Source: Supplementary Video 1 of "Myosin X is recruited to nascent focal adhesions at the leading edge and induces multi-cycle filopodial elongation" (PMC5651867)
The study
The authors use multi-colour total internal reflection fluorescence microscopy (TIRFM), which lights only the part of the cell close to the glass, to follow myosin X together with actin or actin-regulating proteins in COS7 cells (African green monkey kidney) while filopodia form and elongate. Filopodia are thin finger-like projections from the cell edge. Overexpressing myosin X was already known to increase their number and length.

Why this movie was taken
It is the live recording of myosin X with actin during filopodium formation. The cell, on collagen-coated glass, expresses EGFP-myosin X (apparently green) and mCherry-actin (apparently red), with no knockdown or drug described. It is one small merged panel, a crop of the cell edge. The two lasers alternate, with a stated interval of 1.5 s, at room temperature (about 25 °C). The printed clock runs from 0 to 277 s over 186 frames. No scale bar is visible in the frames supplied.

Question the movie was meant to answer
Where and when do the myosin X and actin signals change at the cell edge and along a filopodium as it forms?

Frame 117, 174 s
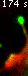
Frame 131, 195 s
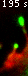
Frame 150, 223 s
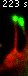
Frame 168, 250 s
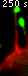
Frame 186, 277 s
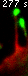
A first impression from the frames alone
The new tip advances about as fast as a myosin X patch travels along the mature shaft. By eye on the sheets, the new tip advances at nearly constant speed from 198 to about 229 s. The early patch on the mature shaft (31 to 36 s) covers distance at a similar, perhaps slightly higher, rate. During this fast growth the new shaft carries almost no myosin X. Faint shaft signal appears from about 229 s, close to when growth drops. Inference: a tip moving near motor speed would rarely be caught by motors from the cell, so the fast-growth tip would run on motors loaded before launch. Alternatively, motor speed and tip speed are mechanically linked. The similarity may be coincidence because only one patch is compared and there is no scale.

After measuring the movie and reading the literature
Filopodium tip not shown to match motor speed
In one cell, the tip of a growing cell finger moves at a speed inside the very wide range of a few faint myosin X patches, but the patches are too few to show a match, and the paper's own averages put the motor at nearly five times tip speed.

The decisive tests cannot be run here: many motor tracks and tip speed in one filopodium at faster sampling, unsaturated tip intensity, and altered motor speed. What follows concerns one cell, one new tip and three independent patch tracks.

The first reader saw the new tip advance about as fast as a myosin X patch on the mature shaft, and inferred that motors from the cell would rarely catch it. The tip is fast: 1.65 px/frame early, about 1.25 by 220-229 s, then nearly stopped. Scaled from the paper's Fig 2B by eye, the peak is near 120 nm/s. Tipward patches are real in 4 of 4 overlapping windows, but their best speed varies from 1.0 to 3.5 px/frame. Of three hand tracks, one is near tip speed, one is faster and one is ambiguous. A match is therefore allowed but not shown.

The shaft is sparse rather than empty. Patches trail the tip at 198-202 s and weak signal continues through fast growth. Later signal behind the tip begins near 220 s, not 229 s. Part is halo from the neighbouring tip, although some is new; the lower shaft dims after the stop while a higher stretch does not. Motor speed on the new shaft could not be measured.

The inference of pre-loaded motors is not supported. The paper reports motors at 247±68 nm/s (n=55) and tips at 53±19 nm/s (n=58). Fig 2B shows myosin X at this tip roughly doubling during fast growth, in one filopodium and with possible contributions from TIRF depth and nearby halo. The movie cannot check this because green is clipped. One merger event in MOESM7 shows myosin X moving far faster than a tip, but at a different time and with a threshold-dependent front.

Some evidence runs against my reading. One track and one window are as slow as or slower than the tip. In pixels per second, tips in 3 of 5 other movies are nearly as fast, so this tip may not be exceptional, and the paper's lower mean may include slower phases.

My preferred explanation, at about 65%, is a few slow or undersampled patches compared with one fast growth phase. Published single-molecule runs mixed with stalls, and the authors' warning about 1.5 s sampling, make this plausible. A mechanical link between motor and growth speed is open; it has been studied with motor-swapped myosins and does not need equal speeds. Continued Myo10 gain after launch is published. Little remains as new.

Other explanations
1) Tip near motor speed, running on pre-loaded motors (about 12%). For: sparse shaft; track A. Against: the Fig 2B rise (n=1, with caveats); the paper's 4.7-fold speed gap between population means; 1 of 3 tracks faster and 1 ambiguous. The trailing patch at frames 133-136 is gone by 137-138; whether it joined the tip is unresolved.
2) Motor and tip speed mechanically linked (about 15%). For: PMC10801316 reports in vitro gliding speed correlating with extension velocity across tip-localised motors. Against: nothing direct; a link does not require equal speeds, and this movie cannot test it.
3) Near-tip shaft signal marks or causes the slowing (about 8%). For: signal just behind the tip rises from frame 148 as the tip has begun to slow (1.54 to 1.29 px/frame). Against: halo contributes; lower-shaft signal falls; one event only.
Sampling at 1.5 s favours slow patches; the authors say it may lower their motor speeds. This is part of the preferred explanation.

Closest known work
Nearest is the source, PMC5651867 (opened): the same comparison over populations, finding a 4.7-fold gap. Left over as new: only the within-cell comparison, which has too few tracks to decide.
PMC11527427 (opened, selected passages): dense Myo10 cluster starts the filopodium; elongating puncta have a median of 160 nm/s; initiating puncta then gain a mean of 95 molecules. Same: cluster launch and fast tips. Differs: U2OS cells, counted molecules.
PMC5077179 (opened, selected passages): single myosin 10 smooth runs about 1.4 µm/s, mixed with stalls and diffusion; tipward population 0.28±0.69 µm/s.
PMC10801316 (opened, selected passages): motor-swapped MYO3A in COS7; extension velocity correlates with in vitro gliding speed. Close to the proposed speed test, but not native myosin X.
PMC2885239: tried, not in the open collection. PMC5346999, PMC5025751, PMC10790087: search abstracts only, not opened.

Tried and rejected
Single patch speed from shear, lag and velocity correlation: rejected, peaks range from 1.0 to 3.5 px/frame across windows.
New-shaft motor speed: below null, so nothing measured.
Summed tip green: flat at about 5400-6600, uninformative because clipped; it neither supports nor refutes the Fig 2B rise.
Red bleed-through: rejected, late mid-shaft red about 130 with green about 1-2.
MOESM7 front as a clean motor speed: rejected. It is 1 event; the 120-level fit includes a non-contiguous outlier at frame 69 (7.7 px/frame; 9.6 at the 60 level); tip growth (0.7-0.9 px/frame) was measured 40 or more frames earlier. The front follows the fastest or brightest motors, and at this movie's scale it would be over 500 nm/s, above the paper's 237±69. It is kept only as a qualitative sign that myosin X can move much faster than a growing tip.
My first wording, that this tip is unusually fast for the study: withdrawn after comparing movies (MOESM3 0.40, MOESM4 1.00, MOESM5 0.81, MOESM6 0.82 and 0.93 px/s); pixel scales there were not verified.
My first wording, sparse shaft in 5 of 5 movies: withdrawn; not measured, and MOESM6 frame 85 and MOESM7 show visible shaft green.

